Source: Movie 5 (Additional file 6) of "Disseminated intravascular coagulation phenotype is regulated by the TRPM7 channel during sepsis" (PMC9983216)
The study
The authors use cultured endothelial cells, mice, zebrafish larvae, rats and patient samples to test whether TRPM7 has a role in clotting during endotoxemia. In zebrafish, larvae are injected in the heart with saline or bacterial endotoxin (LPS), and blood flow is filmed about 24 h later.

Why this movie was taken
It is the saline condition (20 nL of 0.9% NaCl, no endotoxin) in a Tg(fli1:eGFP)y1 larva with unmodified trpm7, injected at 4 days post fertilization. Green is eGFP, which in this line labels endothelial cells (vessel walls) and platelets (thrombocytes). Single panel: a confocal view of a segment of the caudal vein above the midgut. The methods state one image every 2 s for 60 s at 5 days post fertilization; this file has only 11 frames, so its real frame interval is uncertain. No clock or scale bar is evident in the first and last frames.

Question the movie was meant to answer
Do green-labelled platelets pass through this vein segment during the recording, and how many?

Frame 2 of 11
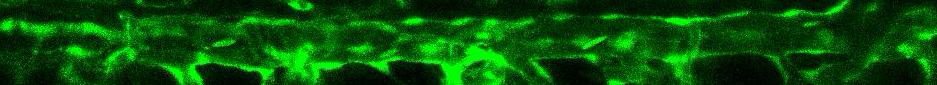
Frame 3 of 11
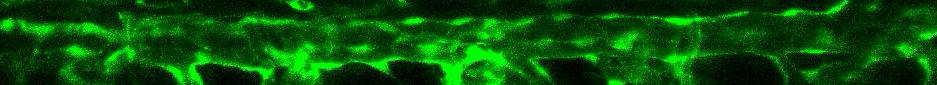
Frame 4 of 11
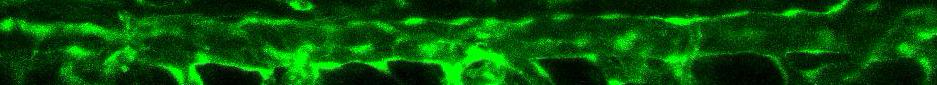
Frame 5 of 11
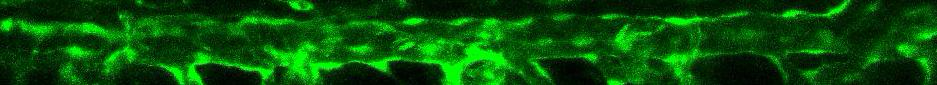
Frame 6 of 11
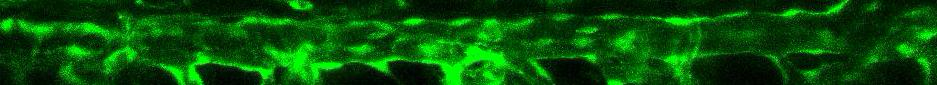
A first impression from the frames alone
Shared lean with variable slope: each passing thrombocyte may carry a single-frame record of flow direction and speed. Seen: sharp lumen bodies lean the same way. In the close-up, the frame 11 streak is longer and shallower than the frame 2 body but spans a similar height across the vein. Known: line-by-line scanning shears a moving cell along the flow while roughly preserving its height across it. Inference: the two could be similar thrombocytes at different speeds, for example in different flow layers or phases of the heartbeat. The lean would mean flow toward one end of the vein once the scan order is known. This could recover velocity from a movie too slow to track cells, but differences in cell shape or focus could give the same slopes.

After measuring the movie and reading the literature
Fast blood cells appear slanted by line scanning
In this zebrafish vein 27 of 31 passing bright bodies lean the same way, most likely because the microscope draws each picture line by line while they move, but a reliable speed for each single cell was not shown.

What fails or is missing comes first. Reversing the scan order, the decisive test, cannot be done with these files. In the main movie, pairing cells between frames does not show flow direction (19 leftward against 12 rightward pairs, p 0.23). The proposed single-cell speed record is not supported: in file 13 paired cells with larger steps had smaller leans, the wrong way round, and file 8 showed no relation.

The lean itself is real. In the main movie 27 of 31 passing bodies lean up-right and one leans the other way, median 0.96 pixels per line. Unslanted synthetic cells in the same frames gave 0.01, but one cell carries an error of 0.3 to 0.65. The frame 11 body is longer and shallower than that of frame 2, and also less tall (12 against 15 pixels), so the pair cannot separate speed from shape.

The likely cause is line-by-line scanning of moving cells. In file 13, two vessels in the same picture lean oppositely: 84 of 129 bodies one way above (17 the other), 68 of 74 the opposite way below, with opposite medians in 22 of 23 frames. File 10 agrees: 42 of 51 and 12 of 15, 6 of 8 frames. Jitter or fixed skew would not do this. Cells tilted by flow should flip across a vein's midline; in the main movie only 1 of 27 off-midline bodies leans the other way, and none of 102 in file 7. Up-right lean goes with leftward movement in file 13's upper vessel and in file 8 (both p 0.0005). The oppositely leaning lower vessel only hints at rightward movement (p 0.05; 0.29 in the range first tested), and 5 of 8 vessels, including the main one, gave no direction.

So opposite lean is seen; scanning as cause, and leftward flow in the main movie, are inferred. Lean falls away from the midline in file 7 (rho -0.36) but not in the main movie, and cell heights vary. An average speed per vessel remains possible but uncalibrated.

The paper counts platelets; the passages, Fig. 4 and Fig. S3 that I examined give no lean or velocity. Scan distortion of moving blood cells is known (PMC6610068), and zebrafish line-scan velocimetry exists (PMC1955438). What is left as new is modest: the sign of lean in slow count movies. File labels conflict with the figure, so treatments were not compared.

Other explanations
1) Real tilt of elongated cells in flow (about 0.07 as the main cause of the shared sign). For: tilt alone can create lean in single cells. Against: expected to flip at the midline of one vein; opposite leans are 0 of 13 above and 1 of 14 below in the main movie, 0 of 102 in file 7. Not tested in three dimensions: a confocal slice off the vessel axis was not excluded. 2) Cell shape, size or focus sets the differing slopes, including frame 2 vs 11 (about 0.6; may coexist with scan shear). For: height CV 0.32, corrected width CV 0.22, rho 0.52 between length and height in file 7, failed speed pairing. Against: layer trend in file 7. 3) Jitter, whole-sample motion or fixed skew (about 0.03). Against: opposite lean in two vessels in 22 of 23 and 6 of 8 frames. For: walls do move in files 8, 9 and 13 and produce false objects, 55-138 of negative polarity in the looser detector. 4) Noise or compression (about 0.01). Against: zero-lean synthetic median 0.01. 5) Some bodies are other GFP-positive blood cells rather than thrombocytes: not testable here and does not change the lean.

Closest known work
Nearest opened: PMC6610068 (keyword passages): scan speed and direction distort the apparent size and velocity of moving red cells, with a correction. Same physics; it uses line-scans. Nearest in animal and microscope: PMC1955438 (passages): confocal line-scan velocimetry in zebrafish embryos, cell size in the scan reports velocity. Also opened by passages: PMC9022085, velocity from line-scan streak angle; PMC6516827, 2D raster judged too slow for cell speed so the slow scan is frozen; PMC7187339, within-frame raster artefacts. Search abstracts only: PMC7412466 and PMC13289718, rolling-shutter distortion used for ranging or corrected. Left as new: only that whole-cell lean in a slow 2D count movie carries the sign of flow, shown as opposite lean in two vessels in these files. Ten or fewer searches of open papers cannot show that nobody has noted it.

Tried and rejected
Median-frame detector picked up moving walls (55, 73 and 138 negative-polarity objects in files 8, 9 and 13); replaced by one-frame-only detector. Frame-to-frame direction: significant in 2 of 8 vessels, not in the main movie. Per-cell or per-frame speed versus lean: wrong sign in file 13, not significant in file 8. Heartbeat grouping: p 0.07 and 0.23. Constant height and corrected width: failed. Layer trend: present in file 7, absent in main. Saline versus endotoxin lean: dropped because labels conflict and there is one larva per file. Line-order reversal: impossible with these files.

